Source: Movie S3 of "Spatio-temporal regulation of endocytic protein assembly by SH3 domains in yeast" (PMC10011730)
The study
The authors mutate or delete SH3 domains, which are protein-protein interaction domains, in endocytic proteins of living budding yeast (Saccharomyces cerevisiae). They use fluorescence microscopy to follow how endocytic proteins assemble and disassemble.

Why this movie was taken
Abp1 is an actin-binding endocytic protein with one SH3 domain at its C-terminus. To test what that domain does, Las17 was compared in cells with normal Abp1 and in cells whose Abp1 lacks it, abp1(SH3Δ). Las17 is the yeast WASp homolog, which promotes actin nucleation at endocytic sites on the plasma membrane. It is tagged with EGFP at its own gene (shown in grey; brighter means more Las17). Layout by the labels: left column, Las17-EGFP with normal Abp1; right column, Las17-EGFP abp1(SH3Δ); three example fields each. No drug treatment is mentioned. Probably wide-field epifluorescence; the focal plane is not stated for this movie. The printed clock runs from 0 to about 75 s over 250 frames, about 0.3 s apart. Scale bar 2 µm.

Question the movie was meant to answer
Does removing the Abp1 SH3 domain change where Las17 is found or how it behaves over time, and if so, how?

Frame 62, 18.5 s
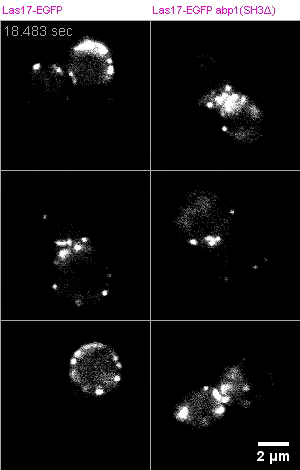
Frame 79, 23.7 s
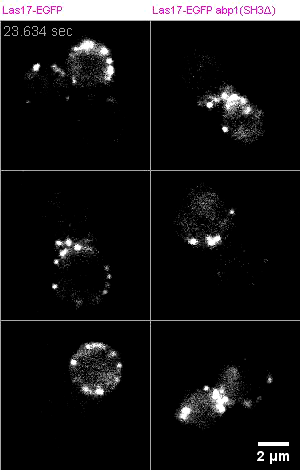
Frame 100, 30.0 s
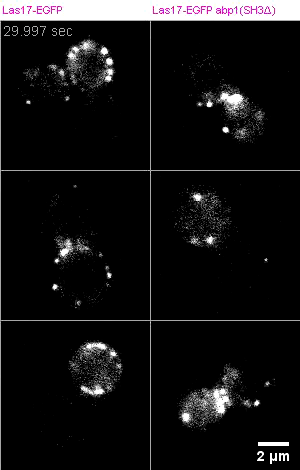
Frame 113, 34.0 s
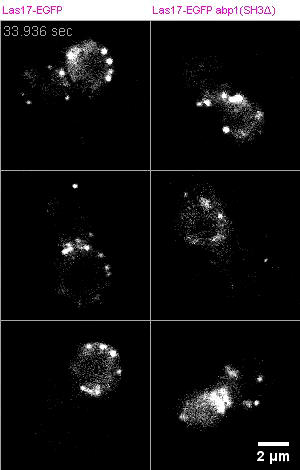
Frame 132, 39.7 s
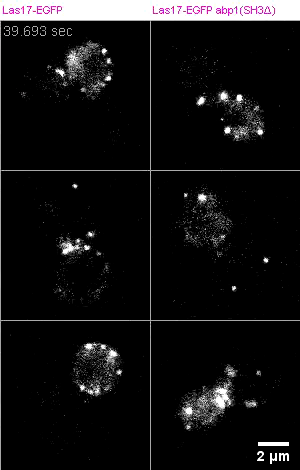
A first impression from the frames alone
Some Las17 structures move in a run-and-pause way in the mutant, while control patches stay in place. Seen: several mutant spots change position by about 0.5-1.5 µm through intermediate positions, pause, rebrighten and move again, while nearby patches hold still. Control patches mostly fill and empty in place. Known: Las17 normally stays near the membrane at the base of the site, so travel of a micron or more is unexpected for it; internalised vesicles can move along actin cables. Inference: without the Abp1 SH3 domain, some Las17 may stay on detached, incompletely dismantled actin or coat bodies. The stop-go pattern suggests intermittent engagement with a track rather than free diffusion. The cells are few and probably differ in cell-cycle stage.

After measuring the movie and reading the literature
Some mutant Las17 spots travel; one crosses cell
In yeast lacking part of the protein Abp1, some spots of the actin activator Las17 wander instead of staying put, as the authors already report; in this movie one clearly followed spot also makes a fast micron-scale trip across a cell body and stops, but one trip cannot show that it rides a track.

Las17, the yeast WASP, normally sits at the base of an endocytic site. The first reader saw Las17 spots travelling in a run-and-pause way when Abp1 lacks its SH3 domain, and suggested that they ride a track. The tests that would settle the track (cable, coat or vesicle marker, 3D, stage-matched cells, loss of formin cables) cannot be run on this movie.

The extra movement is real here. With the same settings, 18 of 122 mutant tracks but 0 of 139 control tracks moved more than 0.5 µm, with some in each of three mutant fields. The contrast held over six settings; a pasted copy of the moving spot was recovered in control cells in 12 of 18 trials. Neighbouring spots stayed within 0.2 µm, so the cells were not drifting. Three unmatched fields per strain are not a population. A looser tracker gave five long control tracks, and Abp1 itself showed no extra movement in Movie S2.

"Run and pause" is only partly right. Of the four named events, one is convincing. A compact spot in the bottom field leaves the crowded neck, crosses the dim body, covers 1.7 µm in 5.5 s and stops, beyond a random walk (0 of 5000 for distance). Its second step coincides with dimming, so a new patch is possible. The top and middle examples are blurred and fit diffusion. The 53-74 s event cannot be traced to its start. Testing all long tracks, 4 of 87 mutant and 0 of 106 control tracks were directed, but three of the four were not verified by eye and could be joined neighbours. Uneven speed occurs in 8 of 15 displaced mutant tracks, which joined patches also produce. Repeated stop-go is not established.

The paper already reports the core: Las17 nonmotile in wild type, motile late in life in the mutant, citing this movie, and cytosolic patches. Figure 4C plots about 0.2 µm of inward movement; Figure 3 shows lost Ark1, Prk1 and Inp52 patches; Figures S2 and 6 add no Las17 travel. The authors leave the cause open.

Most likely, incompletely dismantled endocytic material keeps Las17 and moves in the cytoplasm (inference, about 75%). Cable carriage is plausible for the one run, since non-phosphorylatable Pan1 holds vesicles on cables, but this movie does not test it. What is left as new is one micron-scale directed run.

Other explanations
1) Random movement of cytosolic clumps, no track: 11 of 15 displaced mutant tracks are not beyond Brownian at p<0.01, including the named middle and top examples. Does not fit the clear run. About 70% for most moving spots.
2) Fixed patches firing in sequence, or tracker joining neighbours: for the clear run a single spot occupies every intermediate position; about 10%. For the second 0.7 µm step (dims at f110-112), the top cell, the 53-74 s event and the three other tracks that passed the directedness test: 40-50%.
3) A patch sliding on the upper or lower surface: path inside the outline, width only slightly above fixed spots; 2D cannot exclude it; about 15%.
4) Drift, rotation, bleaching: fixed neighbours exclude drift. Bleach correction of movies (Methods) raises late noise and weakens the 53-74 s claim.
5) Cell stage or crowding rather than genotype: three fields each, unmatched. The control middle field has a crowded neck and 0/44 moving tracks, a mild argument against. About 20% contribution.

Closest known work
Nearest: PMC10011730 (source, opened): same strain and protein, reports Las17 motility and cytosolic patches; left as new is only one micron-scale directed run with a stop, and the counts. PMC4775215 (opened, passages): pan1-18TA behaves almost like ark1Δ prk1Δ, with actin clumps and stable vesicle-cable association; cites Huckaba 2004 for vesicles moving with cable flow; early endosomes 125 ± 119 nm/s. Same: vesicles held on cables when the Ark1/Prk1 target is not phosphorylated; differs: no tracking of Las17 in abp1(SH3Δ) in the passages read. PMC8628263 (opened, passages): Pan1/epsin coupling of vesicles to cables, released by Ark1/Prk1 in their model; no travelling Las17 in passages read. PMC4114835 (opened, passages): Abp1 SH3 needed for LatA-resistant FM4-64 uptake; no Las17 tracking in passages read. Huckaba 2004 and Sekiya-Kawasaki 2003 seen only as citations.

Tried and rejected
Drift, rejected with fixed neighbours. Settings sweep. Loose unsmoothed linking, which gave 5 control tracks above 0.8 µm, set aside as prone to joining neighbours. Injection control: 12/18 recovered, 6 missed. Hand-picked Brownian tests: 1 of 3 directed; D came from each track and the tracks were chosen because they moved. All-track test added to remove that choice: 4/87 mutant, 0/106 control at p<0.01; at p<0.05, 6/87 and 0/106; its floor of 0.5 µm in 6 s also excludes control tracks by size alone. Back-tracking the 53 s event failed. Movie S2 did not support extra movement. S1 (30 frames, not tracked) and S4 (Lsb3) carry no test.

